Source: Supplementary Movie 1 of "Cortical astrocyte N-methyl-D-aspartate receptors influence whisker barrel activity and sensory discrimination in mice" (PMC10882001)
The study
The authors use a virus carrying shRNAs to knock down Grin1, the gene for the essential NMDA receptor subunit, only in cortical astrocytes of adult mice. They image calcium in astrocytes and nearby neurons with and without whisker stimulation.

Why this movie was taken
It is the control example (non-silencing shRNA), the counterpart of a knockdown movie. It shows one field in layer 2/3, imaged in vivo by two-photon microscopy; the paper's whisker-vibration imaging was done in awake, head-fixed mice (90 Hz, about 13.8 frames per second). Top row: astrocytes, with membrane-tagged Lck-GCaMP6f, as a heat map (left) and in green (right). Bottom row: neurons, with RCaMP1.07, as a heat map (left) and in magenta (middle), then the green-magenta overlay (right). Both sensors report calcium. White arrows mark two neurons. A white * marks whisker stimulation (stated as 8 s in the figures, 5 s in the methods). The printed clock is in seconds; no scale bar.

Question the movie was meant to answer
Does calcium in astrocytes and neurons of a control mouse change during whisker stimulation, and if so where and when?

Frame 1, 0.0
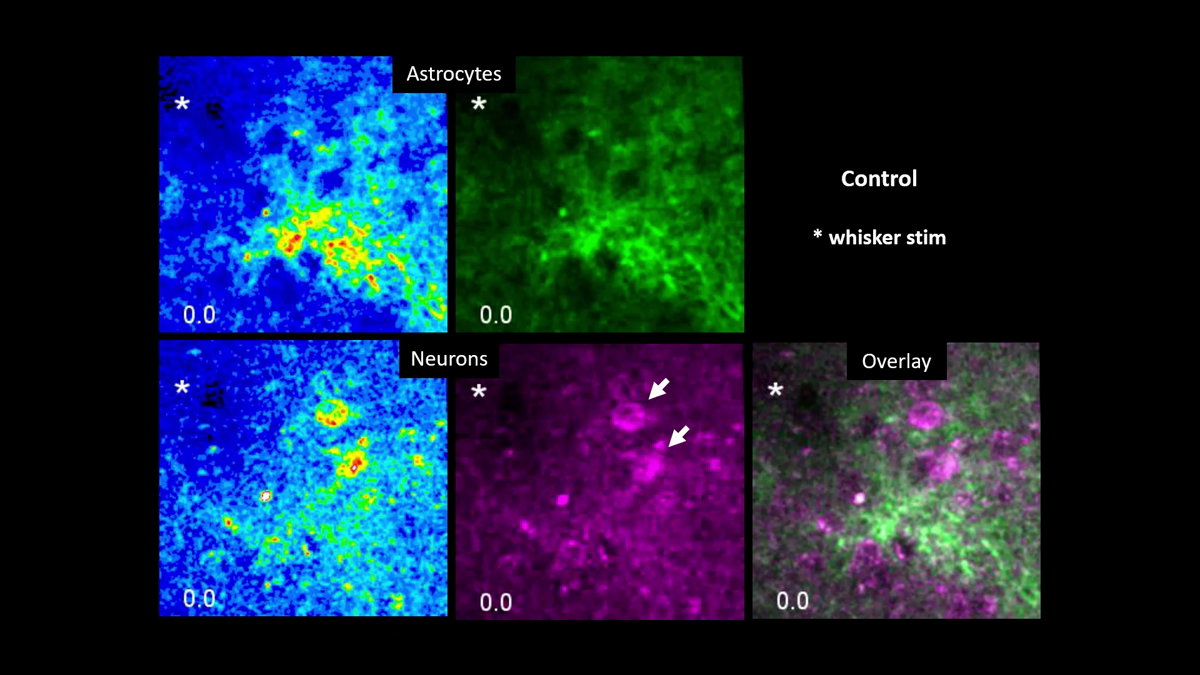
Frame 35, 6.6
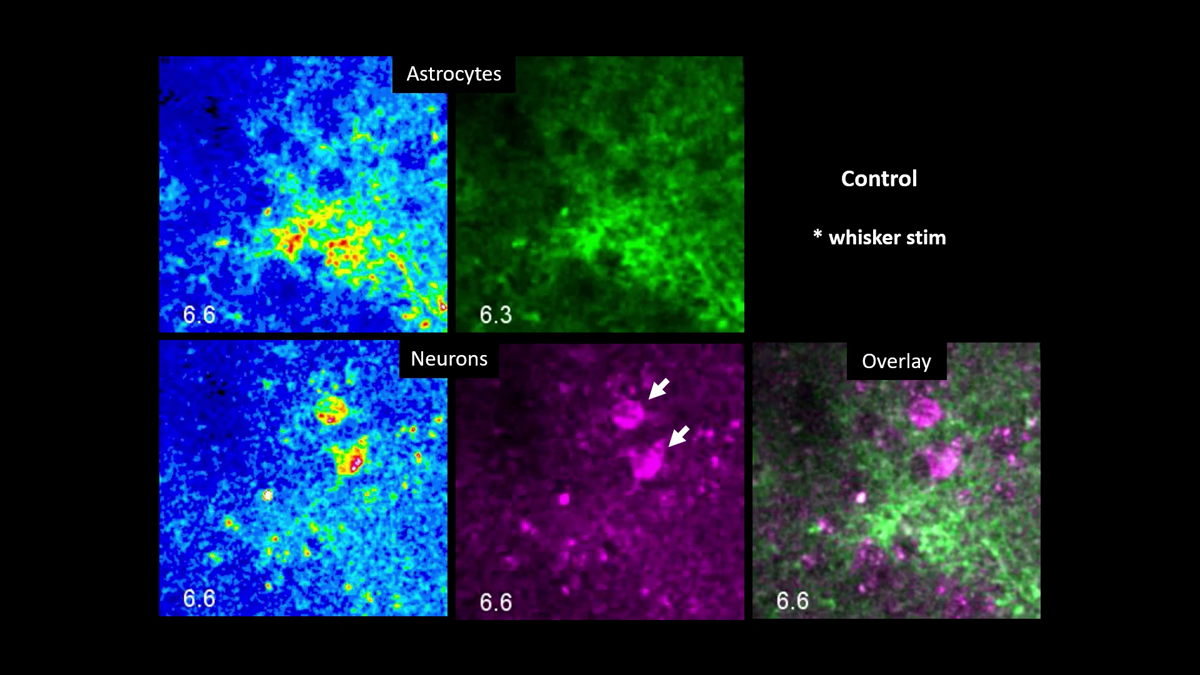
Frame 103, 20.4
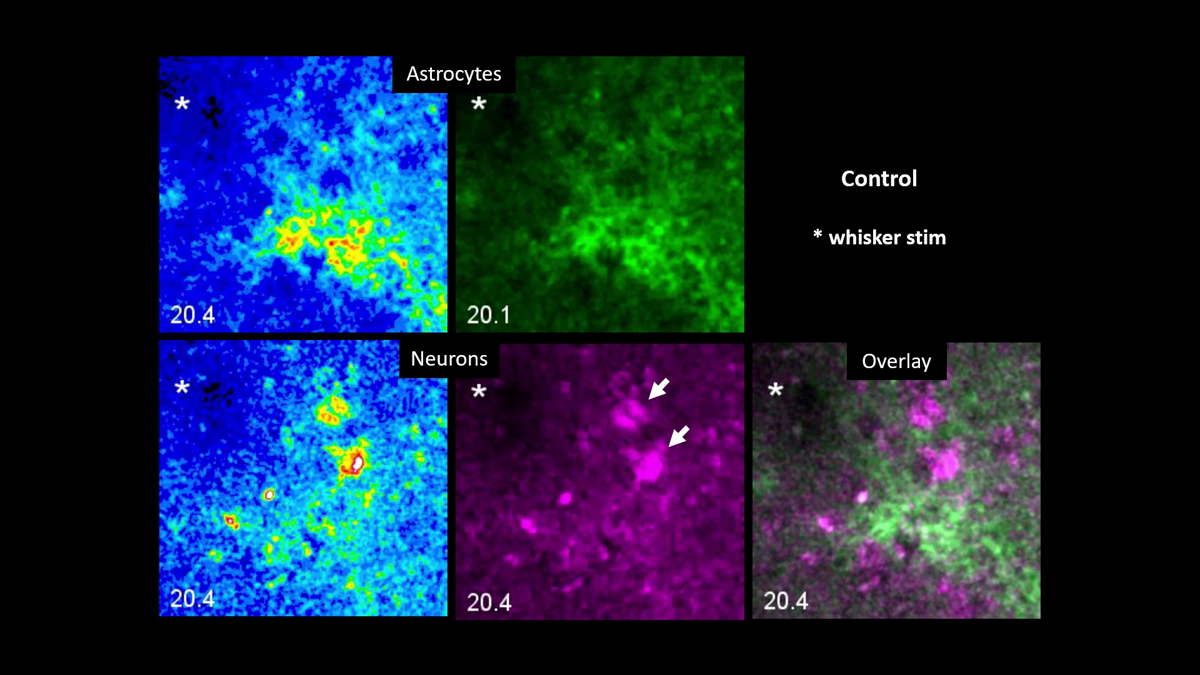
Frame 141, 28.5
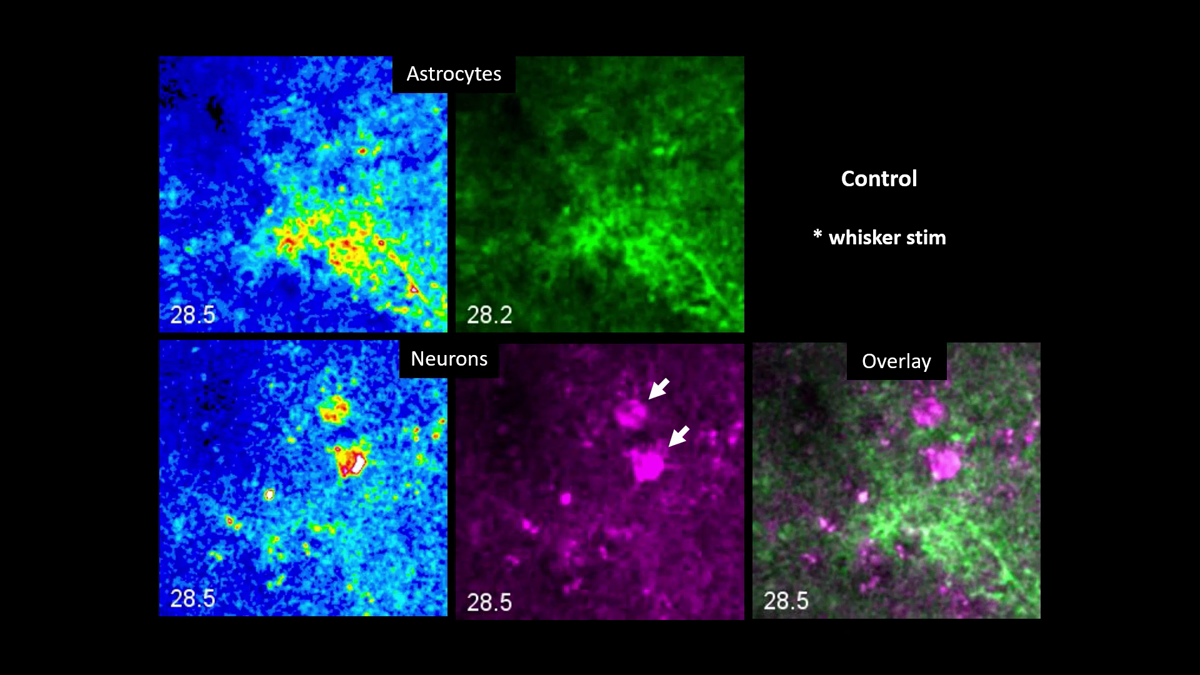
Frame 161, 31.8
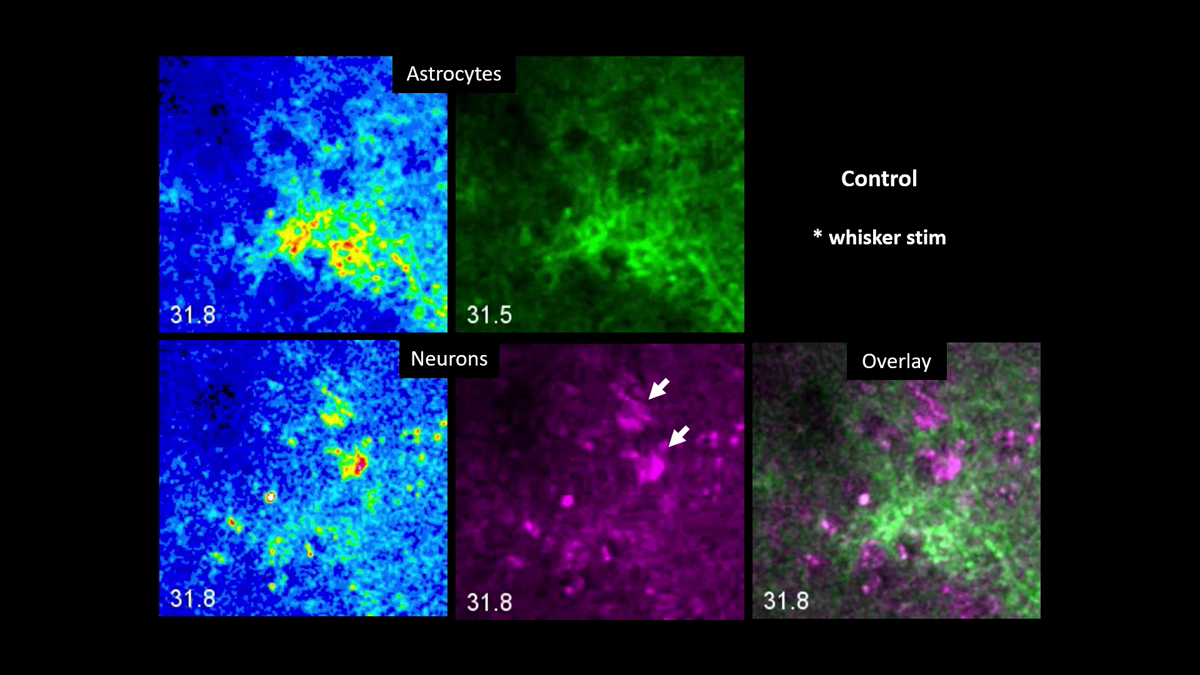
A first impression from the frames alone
The two trials may follow the same slow sequence if aligned to stimulus end; clock 0.0 is probably about 3 s into a stimulus. Seen: the first mark lasts about 6.1 s from clock 0.0, the second about 9.1 s (19.0-28.1 s). The images are grainier at 15.0 and 34.2 s but not at 0.0 s. Inference: if the movie was time-averaged before cutting, the grain marks the true ends of a stretch and 0.0 s is a cut inside one. If both stimuli had equal length, 0.0 s matches about 22.0 s, the dip after the early response. Several events then line up. The lower neuron refills and its long process emerges at 0.9-2.1 s against 22.8-23.4 s. A RCaMP1.07 structure at what looks like the same place near the lower edge is bright at 0.6-2.4 s against 23.4-24.9 s (about 1.4-2.9 s on the first trial's clock). The late neuronal plateau also matches. So the first trial may show a late, repeatable phase of network activity and not a fast onset, which the notes and summary did not consider. A late phase starting 3-4 s into steady vibration could be recurrent cortical activity, or the mouse beginning to whisk or move.

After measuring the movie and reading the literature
First trial starts mid-stimulus; no proven repeated sequence
The control movie joins two separate clips, and the first was cut from a longer recording and probably begins after the whisker vibration had already started; beyond slow activity in two neurons, two trials give no good evidence that the network replays a timed sequence.

Trigger logs, uncut recordings, further trials and whisker video are what this claim needs; none is available, so everything here rests on two trials of one field.

The editing part holds up. After removing the loop, 115 unique images remain, with a hard splice at 14.7/15.0 s. The images were smoothed in time, and smoothing leaves the ends of a stack grainier. In the neuron panel grain rises at both ends of stretch 2 and at both ends of Movie 2, but at neither end of stretch 1. The astrocyte panel agrees at 15.0 s and at both stretch-1 ends, though its rise at 34.2 s is weak. Stretch 1 was therefore cropped from a longer stack. Grain cannot tell whether the crop fell at stimulus onset or later.

Activity level suggests later. In the first frame 4 of 7 regions are above trial 2's pre-stimulus threshold and the neuropil is at 67% of its peak. In trial 2 none has crossed at the first marked frame, and most cross 1.2-1.5 s later. Against this, 3 of 7 regions, including the lower arrowed neuron, are not raised. I infer a start at least about 1.2 s into the stimulus, about 75% likely. The reader's 3 s needs equal stimulus lengths and exact marks, but the marks last 6.3 and 9.0 s and the paper states both 5 and 8 s.

The sequence part is not supported. Aligning the mark ends makes the two arrowed neurons' traces nearly superimpose, but the shared fall dominates. On marked frames only, onset and offset alignment tie at 0.356, because several traces undulate every 8-9 frames and the marks differ by 9 frames. The lower-edge spot and tail are at the same place in both stretches, but the spot brightens soon after trial-2 onset too, and a neighbouring spot lights only in trial 1. Trial 1 resembles late trial 2 mainly through the arrowed neurons, and matching in order disappears without them. That is a slow state in two cells. Its cause is untested; shared field-wide variation and small shifts leave movement open.

The paper does not mention the crop in the passages read, but Fig. 4F already plots control neurons held active through the stimulus, and Fig. 6B shows latencies spread over 8 s. Papers opened report no matching slow sequence in the passages read.

The useful outcome is a caution: stretch 1 of Movie 1 should not be used to judge response latency.

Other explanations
A. Cropped at or very near true onset, response fast: about 15%. For: grain cannot exclude it; 3 of 7 regions are at baseline at 0.0 s; onset-alignment correlations are as good. Against: neuropil at 67% of peak in frame 1, while in trial 2 the rise takes about 1.2 s.

B. Activity or arousal already high before a genuine onset: about 10%. For: trial 2 has a pre-stimulus bump at idx 56-60. Against: the bump is smaller (neuropil 87 against 92).

C. Stretches reuse the same images: under 1%.

D. Movement or focus shifts add to the shared waves: about 30% that they contribute. For: the dark corner co-varies with neuropil (r=0.77); x drifts by about 3 display pixels. Against: the largest x-shifts (idx 17-19, 97-98) do not coincide at offset alignment.

E. Recurrent late activity or active whisking: untested, no behaviour video.

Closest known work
Nearest: PMC10882001 (source, opened). Same preparation; Fig. 4F already plots neurons held active or ramping through the stimulus. What is left as new is only that Movie 1's first stretch is cropped; the repeated order is not established.

PMC10879104 (opened): L2/3 neurons, RCaMP1.07, whisker stimulation. Differs: 1 s stimulus, 2 s window, so no late phase.

PMC8489558 (passages opened): whisker stimulation reduces pairwise synchrony in wS1 and wS2. Differs: multielectrode recordings in rats, opposite sign to the source; no slow sequence in the passages read.

PMC4166033 (opened): passive vibration in anaesthetised rats; no late phase in the passages read.

PMC9250522 (opened): awake barrel cortex; part of its odour-related activity could be due to whisking, which bears on rival E.

PMC8113387, PMC7883307: search results only, not opened.

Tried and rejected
Image reuse: rejected.
Onset or offset as the clear winner from traces: neither; tie at 0.356.
Neuropil-removed traces favoured shifts 73-75 (0.38-0.42 against 0.01 at 64), but order-specific image matching vanishes without the arrowed neurons.
Whole-image similarity peaked at shift 76 (0.39), 3 frames beyond exact offset alignment.
Lower-edge patch: early trial-1 pattern matches trial 2 at 0.25 at best, about equally at idx 77-79 and at idx 90, so no unique time match.
Lower-edge structures as wholly different cells: rejected for spot and tail, upheld for the spot at x=241.
Left cell: large response 1-3.6 s after trial-2 onset, only weak in trial 1; fits a missing early phase or trial variability, but its trace fits onset alignment best (0.72 at shift 62, -0.20 at 73).
Green panel clustering in a check was off by one frame. A check repeated it; two pairs of images merged, the edge result held at 15.0 s and was weak at 34.2 s. Astrocyte timing not used.

